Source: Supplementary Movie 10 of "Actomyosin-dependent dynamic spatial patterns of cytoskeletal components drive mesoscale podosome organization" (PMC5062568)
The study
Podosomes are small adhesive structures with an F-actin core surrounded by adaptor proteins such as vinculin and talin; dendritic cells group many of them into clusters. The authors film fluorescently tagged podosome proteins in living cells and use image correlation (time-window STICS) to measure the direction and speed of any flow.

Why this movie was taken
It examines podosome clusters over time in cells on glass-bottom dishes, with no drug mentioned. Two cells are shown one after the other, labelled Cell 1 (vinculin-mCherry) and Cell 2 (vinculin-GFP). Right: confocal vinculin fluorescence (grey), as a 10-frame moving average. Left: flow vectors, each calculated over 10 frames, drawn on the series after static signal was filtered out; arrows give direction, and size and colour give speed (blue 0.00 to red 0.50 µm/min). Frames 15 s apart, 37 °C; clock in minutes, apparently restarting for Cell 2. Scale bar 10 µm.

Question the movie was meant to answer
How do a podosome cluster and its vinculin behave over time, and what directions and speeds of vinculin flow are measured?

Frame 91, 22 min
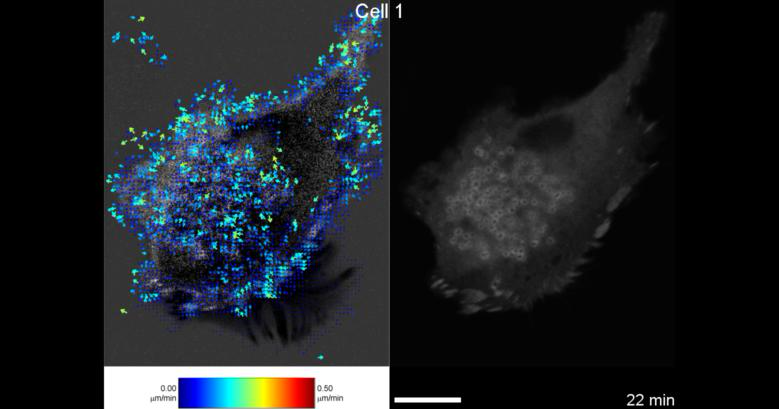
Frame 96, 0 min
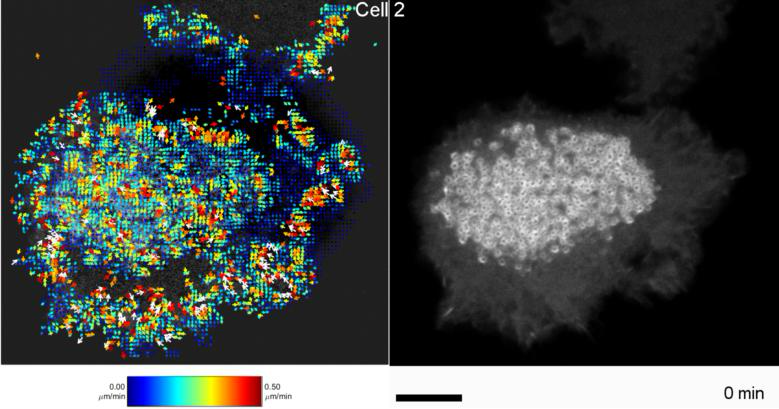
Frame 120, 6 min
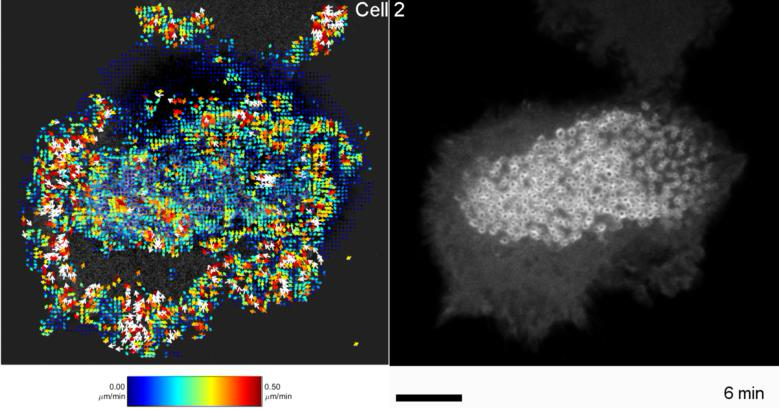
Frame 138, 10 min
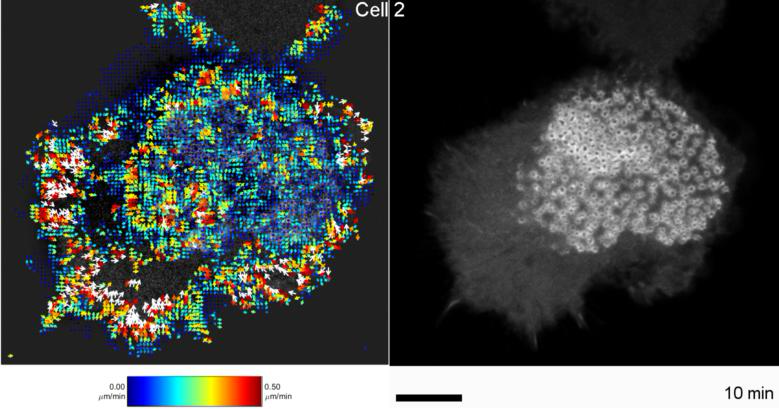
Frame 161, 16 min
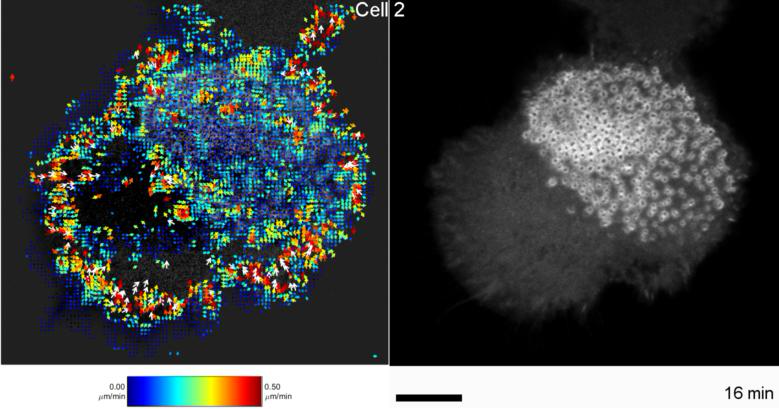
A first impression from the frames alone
Front podosomes are built before the rear dissolves, and mature while it fades, as if both ends share a limited pool. Seen: the cluster elongates first, with dim new vinculin structures added by 5-6 min while most of the trailing end is still present. The trailing end then disappears between about 7 and 11 min, as the new structures become bright rings with dark centres. Cluster area ends up roughly similar although much of its position has changed. Inference: new podosomes may compete with old ones for vinculin, actin or integrin, so maturation at the front could depend on release at the rear. Independent local control at each end, driven by protrusion and polarity, would give the same order.

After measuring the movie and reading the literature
Podosome cluster shifts: both ends change together
In one filmed cell a cluster of adhesive structures relocated by building new ones at one end while the other dissolved at about the same time; part of the late brightening of the new end is a whole-image brightness jump, and nothing here shows that the two ends share a limited supply.

Dependence of front podosomes on rear release could not be tested: that needs raw frames, labelled actin and integrin, and local dissolution of the rear. What follows concerns order and amounts in one event.

Dendritic cells gather podosomes, small adhesions with a vinculin ring round an actin core, into clusters. In Cell 2 the cluster relocates over 0-12 min: new rings appear in the right-hand lamella, the left end disappears, and a middle region persists. This is turnover, not sliding.

The stated order is not confirmed. By area, the rear is lost at least as fast as the front is gained until about 7 min, at three thresholds, though thresholds miss dim new rings. Mean vinculin at both ends changes together: front minus rear is 0.0 or -0.5 min depending on normalisation, intervals including zero. Ring contrast is mixed. RMS and mean absolute contrast make the front lead by 1.5-2.5 min, but RMS invents a 3-min lead in a synthetic swap without lag, and the measure linear in occupancy gives -0.75 or -1.25 min with intervals including zero.

Part of the front brightening near 9 min is a display or focus event: between frames 131 and 133 untouched lamella, neighbouring cell and cluster all brighten by about 13-17%. Uncorrected, it makes the front seem to lag by 2 min; corrected, the correlation peaks at 0 to -0.5 min.

For the shared pool, evidence cuts both ways. Against it, detected podosomes rise from 164 to 218 by 11 min, fine ring signal rises by about 25% relative to the cell, and the middle keeps its contrast; better focus could inflate the first two. For it, the changes mirror each other in time, the far lamella dims over 22 min, and one estimate of bound share stays near 0.37-0.39, while another dips. A fast-mixing pool would itself give near-zero lag. The idea is unsupported, not excluded.

Turnover occurs in 4 of 4 moving clusters measured and little in 1 of 1 stationary cluster. A lag is established in 0 of 4 by the linear measure, and its sign varies.

The source paper already says clusters move by formation at the front and dissolution at the rear, with some coordination, and proposes transport from existing to new podosomes. The supplementary panel it cites for this movie is absent from the page. A review states the same behaviour for myeloid cells; a later model has dissolving cores feed neighbours with actin. Best reading: ordinary polarised turnover at both ends at once, about 75%; its cause is inferred.

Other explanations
1. Limited shared pool (first reader). For: simultaneous mirrored change; far lamella dims; bound share roughly constant through frame 144 by one measure (0.370-0.392). Against: number, area and fine ring signal rise; central zone is not drained; no consistent lag in 0 of 4 clusters. Not excluded; about 12% for vinculin; untested for actin and integrin.
2. Directional handover of components from old to new podosomes (source authors). Compatible with simultaneity, not tested by my measures; about 30%, may coexist with the best explanation.
3. Focus or brightness step. Shown to cause the abrupt brightening near 9 min and the apparent +2 min lag, about 90%; cannot cause relocation.
4. Front leads rear. For: mean |high-pass| in Cell 2. Against: occupancy-linear measure and mean intensity include zero; sign differs in Movie 11. About 20%.
5. Stage drift or cell translation: a stable zone persists and new rings appear in place. Under 5%.

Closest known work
Nearest: PMC3037472 (opened), review: new podosomes form at the front of an existing cluster while those at the back disassemble, in myeloid cells including DCs. Same behaviour; differs in giving no lag or pool, and attributing rear disassembly to calpain cleavage of WASP and talin.
PMC5062568 (source, opened): same behaviour in this movie.
PMC10202956 (opened): model in which depolymerising podosomes release G-actin that diffuses and promotes neighbours; actin oscillations of about 3 µm, not a front/rear swap.
PMC4179490 (opened): DC podosome FRAP half-times, beta2 integrin 319 s, actin 13 s, paxillin 7.5 s; no competition test.
PMC1885947 (opened): WIP, podosome turnover and polarity; no pool test.
Left as new: only the timing numbers for one cell, with no established lag.

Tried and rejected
My first draft claimed front rings mature 2.0-2.5 min before rear rings fade. Withdrawn as established: the RMS measure creates such a lead with no true lag, and the occupancy-linear measure includes zero.
My first draft also used a dip in podosome-bound share against the pool; withdrawn, it depends on the reference.
Uncorrected +2 min front lag (r 0.81) rejected: whole-field step.
Neighbour cell as brightness reference rejected after about frame 147, its region fills with signal (17 to 60).
Movie 9 washout: podosome actin rises from about 41,000 (frame 121) to 236,000 (frame 169) without a dissolving rear, then falls; no refutation, since it starts near-empty, is LifeAct and follows a drug.
Cell 1 masks jump and include focal adhesions; the boxed repeat has wide intervals.
Movie 1 is too sparsely sampled and complex.

